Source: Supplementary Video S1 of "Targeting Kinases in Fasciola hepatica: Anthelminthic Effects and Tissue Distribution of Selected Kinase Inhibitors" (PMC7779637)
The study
The authors culture immature (4-week-old) and adult (12-week-old) liver flukes, Fasciola hepatica, collected from infected rats, and test two kinase inhibitors on them: imatinib (against ABL tyrosine kinases) and BI2536 (against polo-like kinase 1). Flukes are kept singly in 12-well plates at 37°C for 72 h, with medium and compound renewed every 24 h. Worms are viewed every 24 h under a stereo microscope at 10× magnification and scored from 3 to 0 for motility.

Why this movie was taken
It shows one adult fluke after 72 h with DMSO, the inhibitor solvent, as the untreated-type control for the motility scoring. Single view of one worm in a round well, in ordinary light, with no fluorescent marker; brown is the worm's own appearance. No clock or scale bar is visible, and the frame interval is not stated.

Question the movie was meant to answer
What movement, if any, does an adult fluke show after 72 h in solvent alone?

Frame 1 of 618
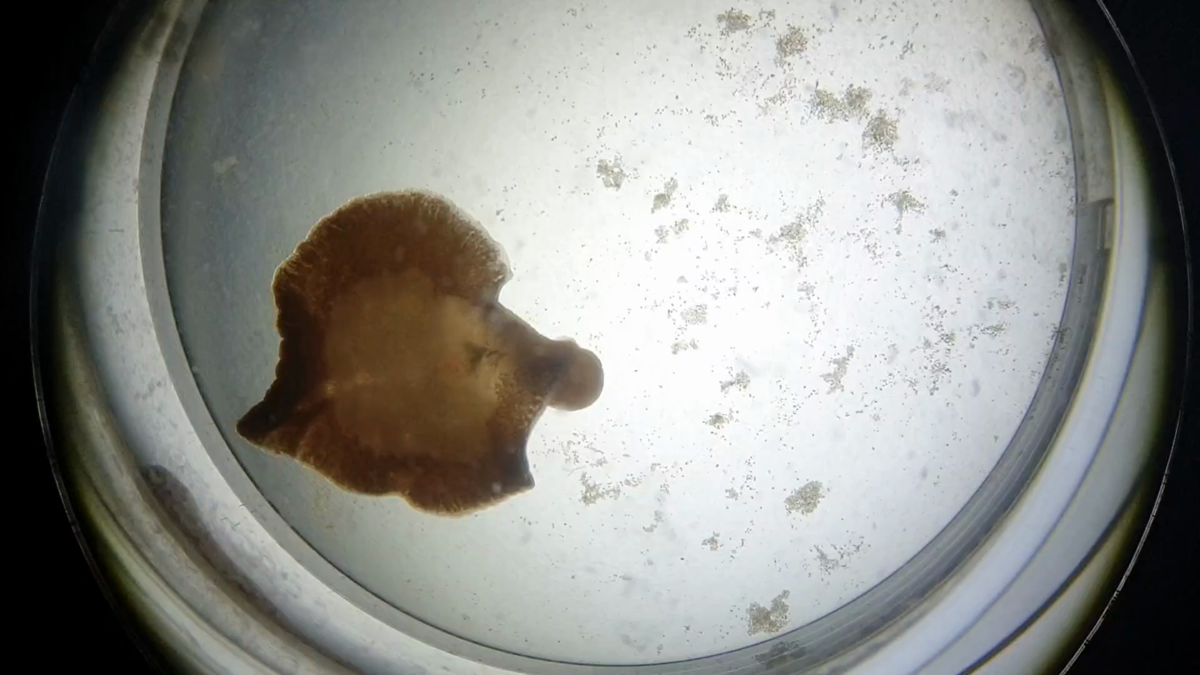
This adult liver fluke is a flat, muscular worm with no body cavity or skeleton. Beneath its syncytial tegument, circular, longitudinal and diagonal muscle layers work against the soft parenchyma: circular muscle lengthens and thins the body, longitudinal muscle shortens and broadens it, and nerve cords coordinate both. In the host's bile ducts, this muscle and two suckers let a fluke grip, crawl and feed. The movie asks whether that neuromuscular system still works after 72 h in DMSO, giving the baseline against which kinase-inhibitor effects on motility are judged.

The fluke appears strongly shortened and broad rather than leaf-like, with folded, puckered margins, which suggests longitudinal contraction. The narrow projection ending in a rounded knob is probably the cephalic cone, though whether the knob is the cone's tip or a protruding sucker is unclear. The dark, granular margins fit the yolk-producing vitellaria and branched gut, and the paler centre fits the testis field. A small, dark, branched spot behind the cone is probably the egg-filled uterus, which coils forward there (PMC4584266). A pale line running back to the pointed end fits the main excretory canal and marks that end as the hind tip. Many small particles, loose and clumped, lie in the well; scaled to a standard well, most are about 0.1 mm, the size of shed eggs, probably mixed with regurgitated gut material. If so, the worm has been reproductively active in culture. A single frame cannot separate active contraction from a fixed posture, so motility remains open.

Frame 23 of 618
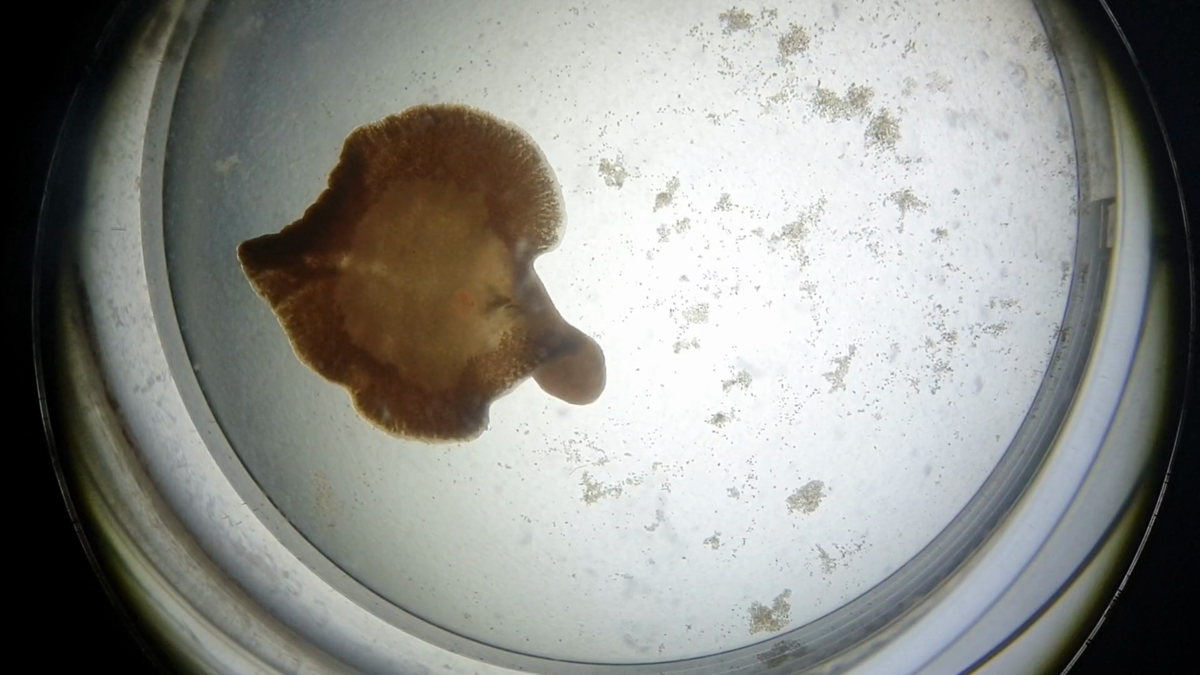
The fluke is actively moving, which settles the question left open by the first frame: its muscles still contract in a coordinated way after 72 h in DMSO. The body swings as one piece around its front end, with the pointed end opposite the cone sweeping through a wide arc while the knob barely shifts. Neighbouring egg-like clumps stay put, so neither a current nor movement of the plate explains the swing. The sweep starts briskly, then slows.

The still knob acts as a pivot, perhaps because a sucker grips the well floor, though no attachment is resolved. The turn probably comes from stronger longitudinal contraction on one flank than the other. Supporting this, one shoulder bulges forward and deepens the notch beside the cone, while the sharp corner on the opposite shoulder rounds off. The cone's tip also changes from a folded ball to a smoother, longer lobe, consistent with local circular-muscle contraction. The fluke has turned in place, without net crawling.

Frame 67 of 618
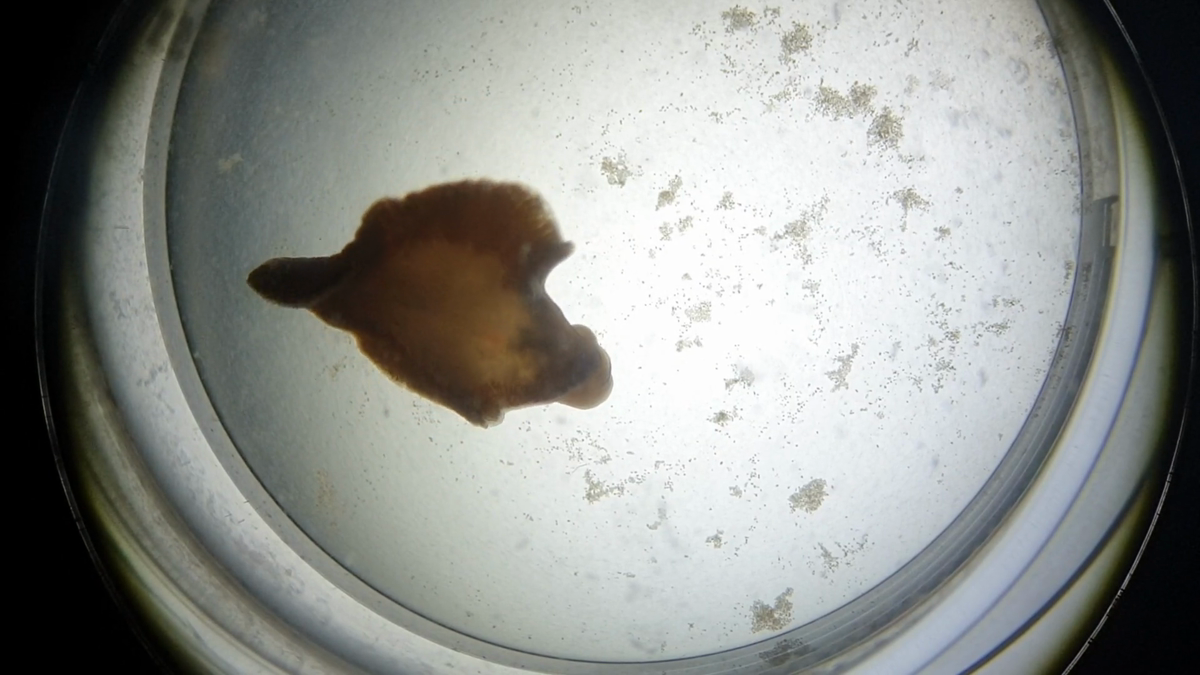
The fluke now narrows and curls instead of swinging, so it can alternate between different muscle patterns after 72 h in DMSO. Its width falls by about a quarter while the distance from hind tip to knob barely changes. Pure circular contraction should have lengthened the body, so the missing width has probably gone into thickness and into margins rolling up or down out of the flat plane. The darker tissue, the blurred vitelline texture at the edges and the shoulder margin drawn into a projecting fold all support this. The hind end turns from a flat point into a dark, finger-like lobe, probably by rolling its edges together, with local circular contraction possible too.

The change starts slowly, then speeds up in the second half. Meanwhile the cone shortens against the body and its tip becomes partly overlapped, consistent with longitudinal retraction. The knob again stays nearly in place, which keeps sucker anchorage plausible but unproven; the fluke still makes no net crawl.

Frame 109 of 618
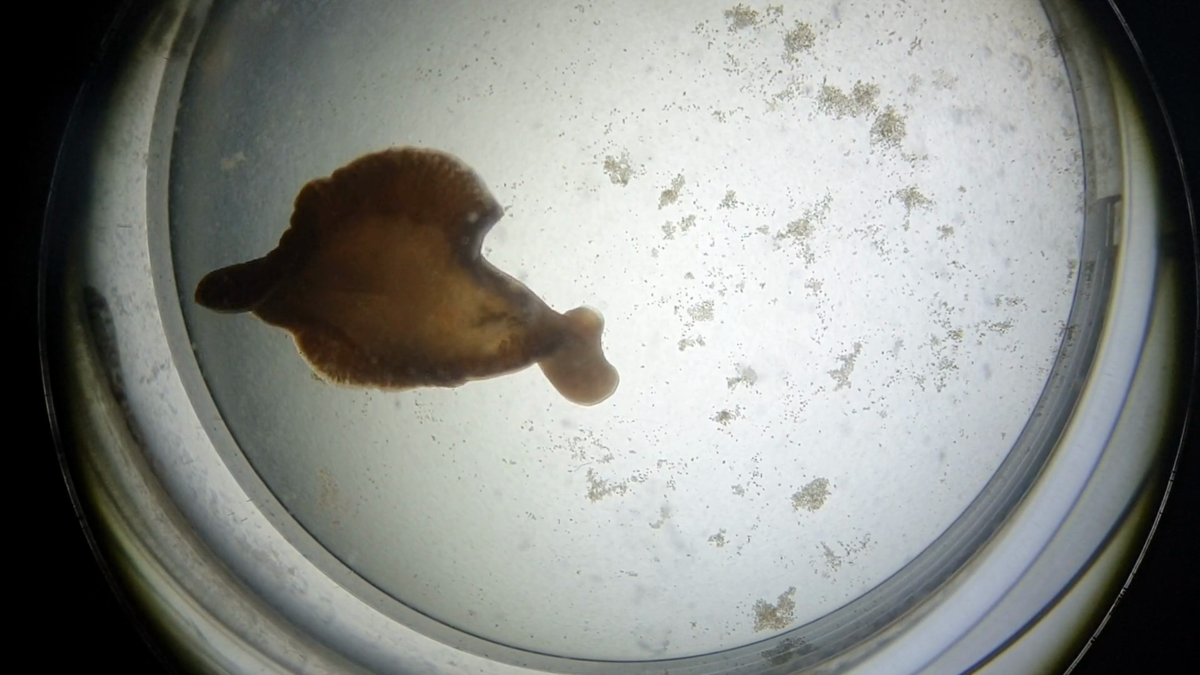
The fluke completes a squeeze-and-relax cycle, so its muscles can release and reverse a contraction as well as hold one. The main body first narrows by roughly a further quarter, nearly pauses, then broadens quickly to about its starting width. A waist deepens ahead of the hind lobe, which swells as the body narrows and thins again as it reopens. The visible area falls by nearly a quarter at the same time and then more than recovers, so much of the tissue has probably rolled up out of the flat plane and unrolled again, as the dark flanks and the returning striped vitelline margin suggest. Circular contraction may also push some soft parenchyma backward into the lobe, as in a hydrostatic skeleton.

The cone meanwhile extends into a clear neck ending in two rounded lobes. The hind tip moves steadily away from it, lengthening the fluke by about a seventh. Circular contraction at the neck with longitudinal relaxation would explain this. One lobe may be a sucker, but no opening is resolved. The front end barely advances, so the fluke stretches backward from a possible anchor without crawling.

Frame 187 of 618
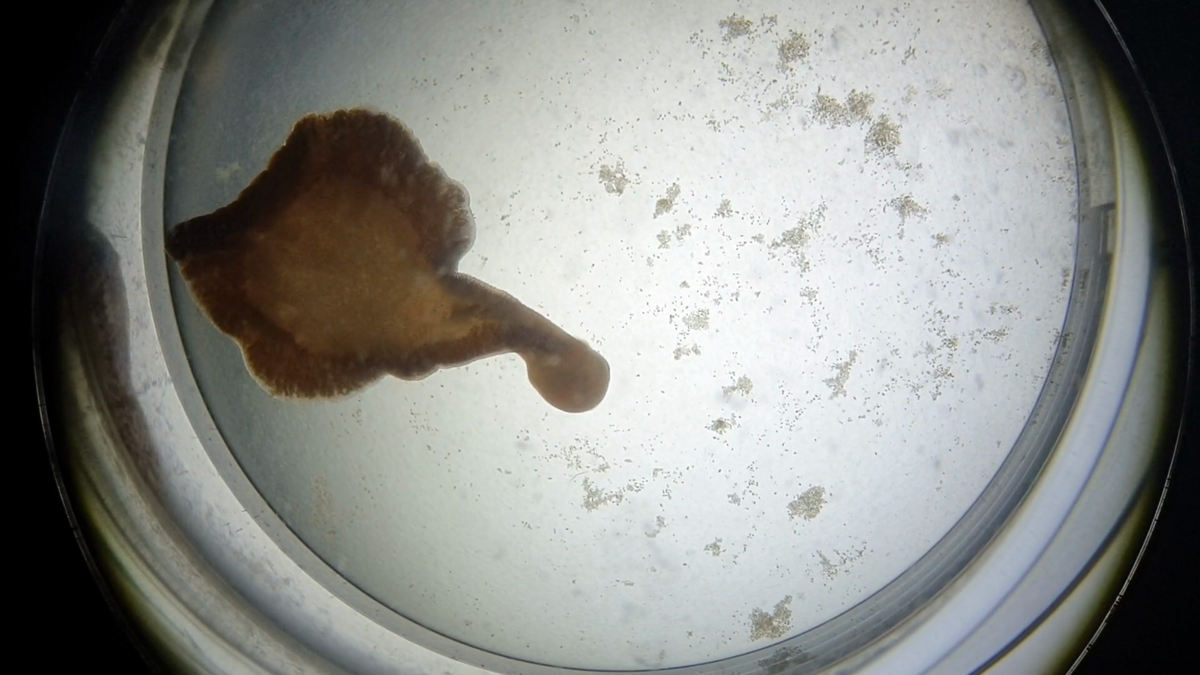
The fluke flattens and spreads while stretching its front end, showing relaxation of the earlier squeeze followed by a slower local reach. The hind lobe quickly opens into a broad, pointed end and the main body widens by about a fifth, its visible area growing by about a third before levelling off. Total length also rises by about a tenth, so muscle shortening one axis to lengthen the other cannot explain this alone. The margins have probably unrolled and the body thinned, perhaps aided by dorsoventral muscles. The dark vitelline border now surrounds the paler central field more clearly.

More gradually, the neck draws out into a slender stalk, consistent with circular contraction. The smaller lobe beside the tip flattens into it, leaving one rounded knob; it was probably a temporary fold, though a retracting sucker remains possible. One shoulder pushes forward and narrows its notch with the neck. The knob again holds its place relative to the egg-like clumps, while the hind tip extends close to the well edge.

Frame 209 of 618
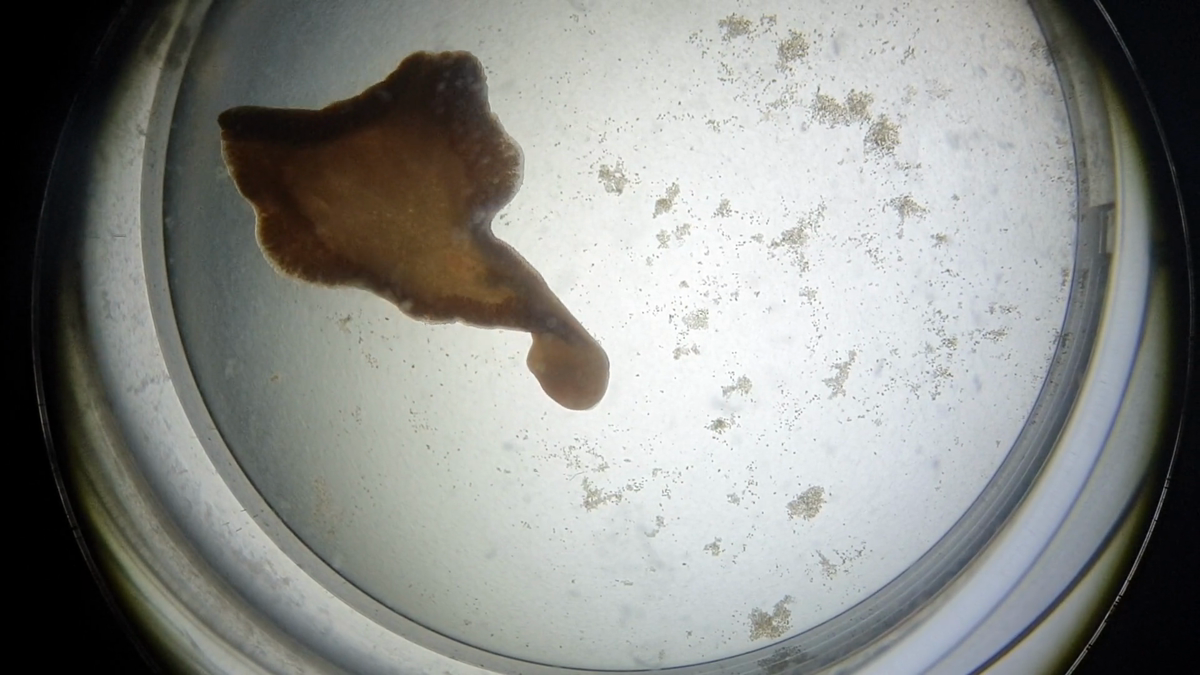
The fluke swings again on its still front knob, but the bending is now concentrated at a hinge: neck and main body turn together by nearly 20 degrees while the knob stays fixed against the egg-like clumps. The slender neck, previously kinked where it meets the knob, comes more into line with it. Probably the longitudinal muscle there shortens on the flank facing the turn while the opposite side yields, so a small local contraction carries the whole body. The swing starts slowly, then speeds up and continues after the hind tip has left the well edge, so a push against the wall cannot be its only cause.

Total length and width hardly change, so this is steering rather than another squeeze. The leading hind margin darkens and becomes concave, squaring off the tip, probably as that edge curls or thickens. The trailing flank's bulge flattens too. An anchored knob remains the simplest reading, with no net crawl.

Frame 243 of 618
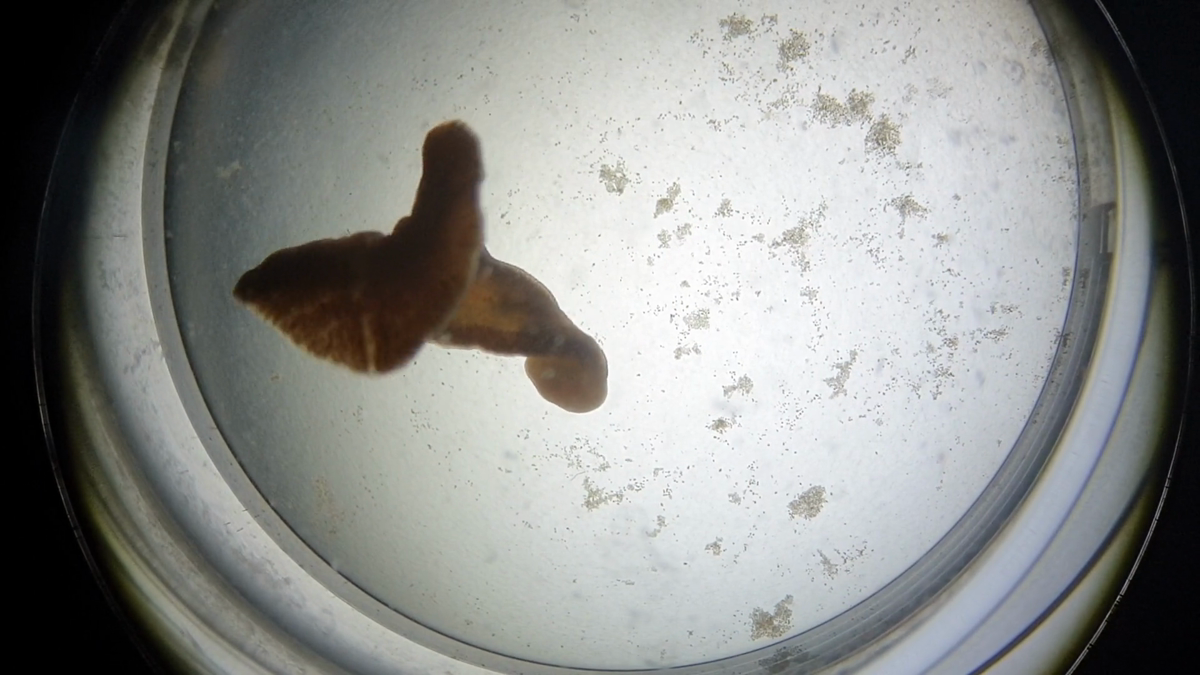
The fluke folds its hind body forward over itself, adding a bend between its two faces to the sideways steering and squeezing seen earlier. The dark hind margin widens into a band whose edge advances toward the neck, slowly at first and then faster, until the flap covers most of the pale central field. The flap is dark probably because light now crosses two layers of tissue, so the earlier darkening there was most likely the start of this curl rather than local thickening.

Longitudinal muscle probably shortens more beneath one face than the other, though whether that face is dorsal or ventral is unclear. The pale excretory line, which first ran to the hind tip, now appears on the flap and ends at its advancing edge, so the true hind tip is being carried forward. At one end of the crease the side of the body rolls into a thick finger, while the flap's free margin stays broad with its striped vitelline border visible, so the fold is oblique. The knob keeps its place beside the egg-like clumps and the neck changes little, consistent with a held front end while the hind body moves independently. Most of the apparent shortening is therefore overlap, not crawling.

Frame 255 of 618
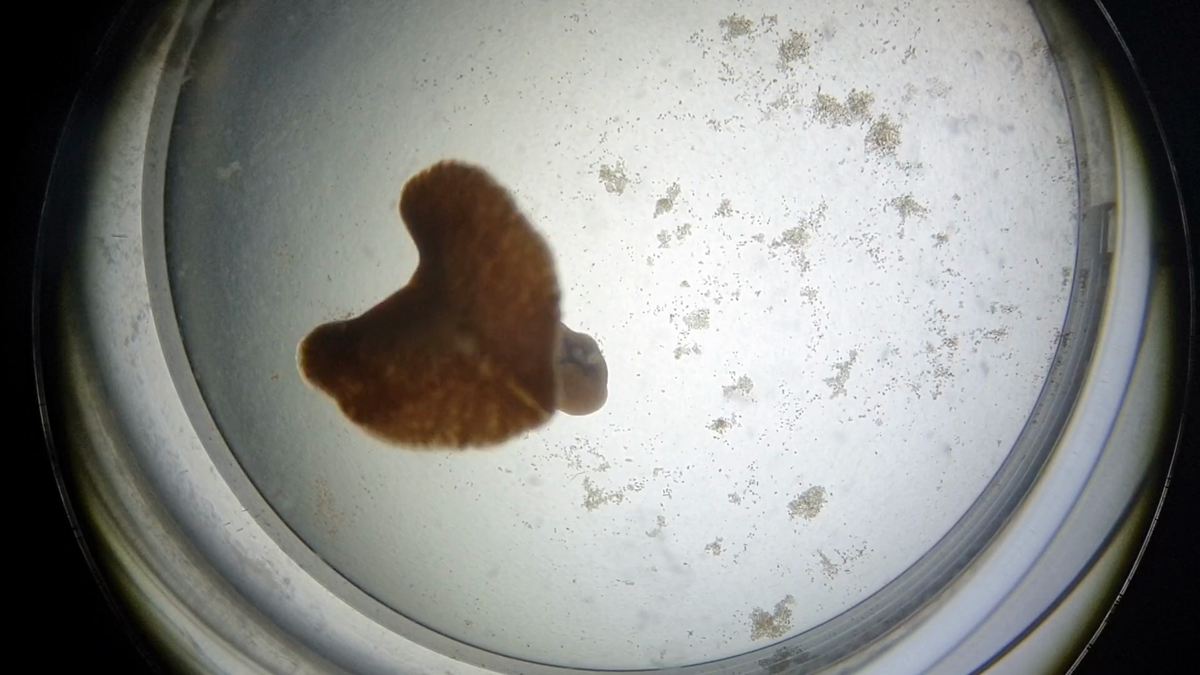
The fluke doubles over almost completely: its hind body slides forward over the neck, increasingly quickly, until only the front knob remains uncovered. The far folded edge also advances toward the knob, so the crease is probably rolling forward, the hidden forebody is shortening, or both. Strong longitudinal contraction along one face, with the other face yielding, would explain the fold.

The finger meanwhile widens into a rounded lobe and the opposite end of the crease becomes blunt, while striped vitelline tissue spreads across the flap. Its margins are probably unrolling as the body folds more evenly along its midline. The pale line on the flap now ends at its edge beside the knob, which fits the main excretory canal opening at the hind tip. If so, the worm's two ends have been brought together. The knob holds its place, again consistent with anchorage, so this is extreme bending without net crawling.

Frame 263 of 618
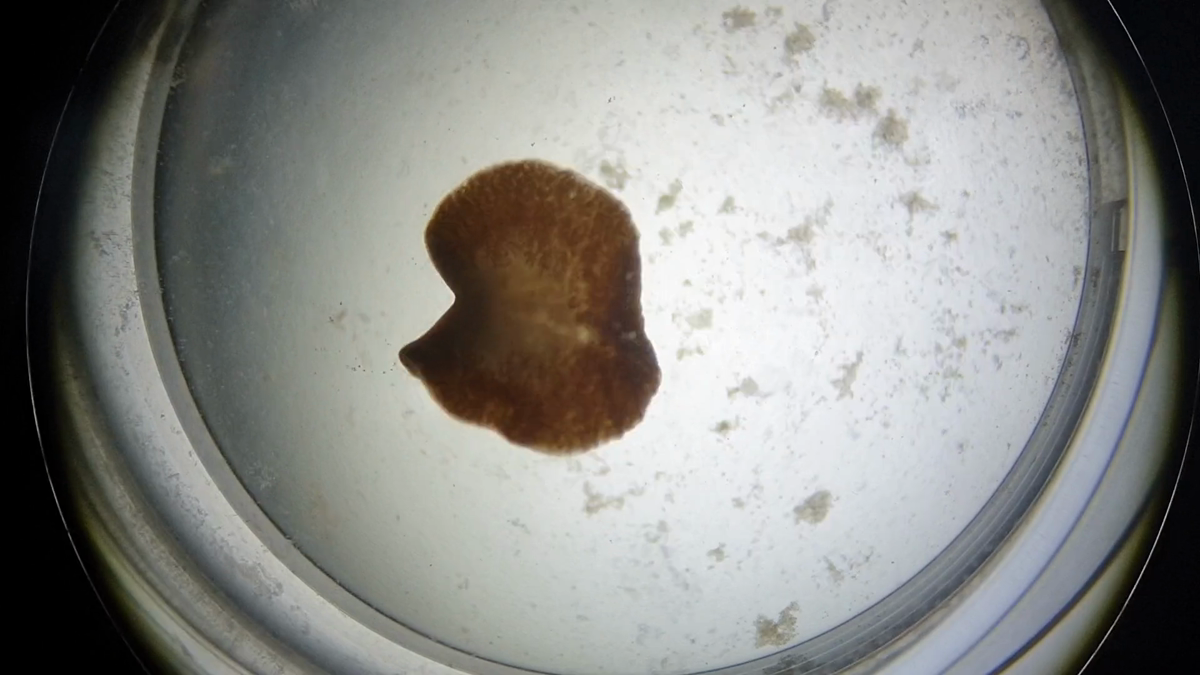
The fluke carries its hind body right over the front end, bringing the earlier folding to its fullest extent. The flap quickly covers the knob, and its leading edge passes well beyond where the knob last lay. A pale spot within the flap moves with it and draws away from the crease. This supports the earlier idea of a rolling crease, with tissue passing from the lower layer into the upper one. Probably a zone of longitudinal contraction on the inner face is travelling along the body.

As it rolls, the flap broadens and the paler central field returns, probably because it is spreading out and less forebody remains beneath it. Focus has also moved up onto the worm, so the crisper vitelline texture is partly optical. The leading margin darkens and the supposed excretory canal fades there, perhaps because the tip curls under. With the knob hidden, anchorage can no longer be checked, and this forward shift alone does not show crawling.

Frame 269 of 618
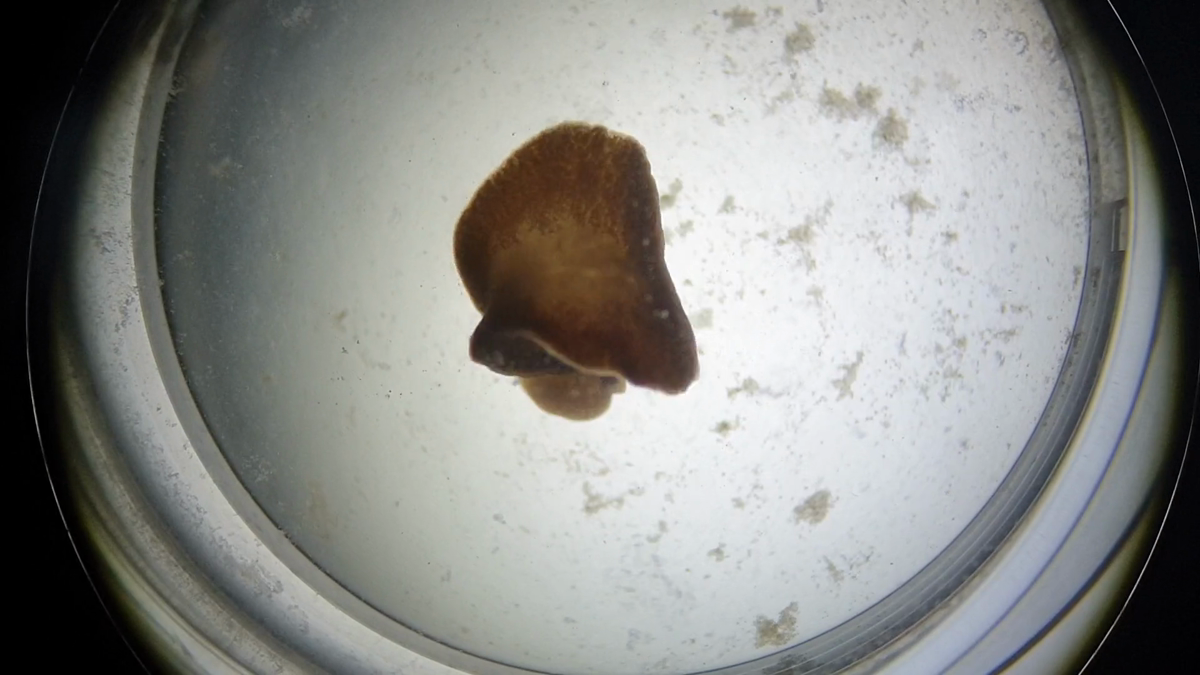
The fluke begins to back out of its fold: the hind flap withdraws from over the front end, slowly at first and then in a rapid step. A pale rounded lobe, probably the front knob, emerges beneath it, close to where the knob was last seen. The lobe stays in place against the egg-like clumps as more of it is uncovered, so the flap is retreating rather than the front end pushing out. This again fits anchorage, though no sucker grip is resolved.

Probably the longitudinal muscle of the inner face relaxes while that of the outer face shortens, perhaps helped by elastic recoil of the compressed parenchyma. The release is uneven. The flap's near edge draws up behind a pale rim and bares a dark strip lying over the front lobe, probably a rolled margin of the forebody, while the flap's opposite edge straightens and darkens, probably by rolling. The far folded edge also moves away from the knob, and the bulk of the body swings round the front lobe to lie more nearly straight behind it. The fluke is therefore re-extending and turning on its front end, not crawling.

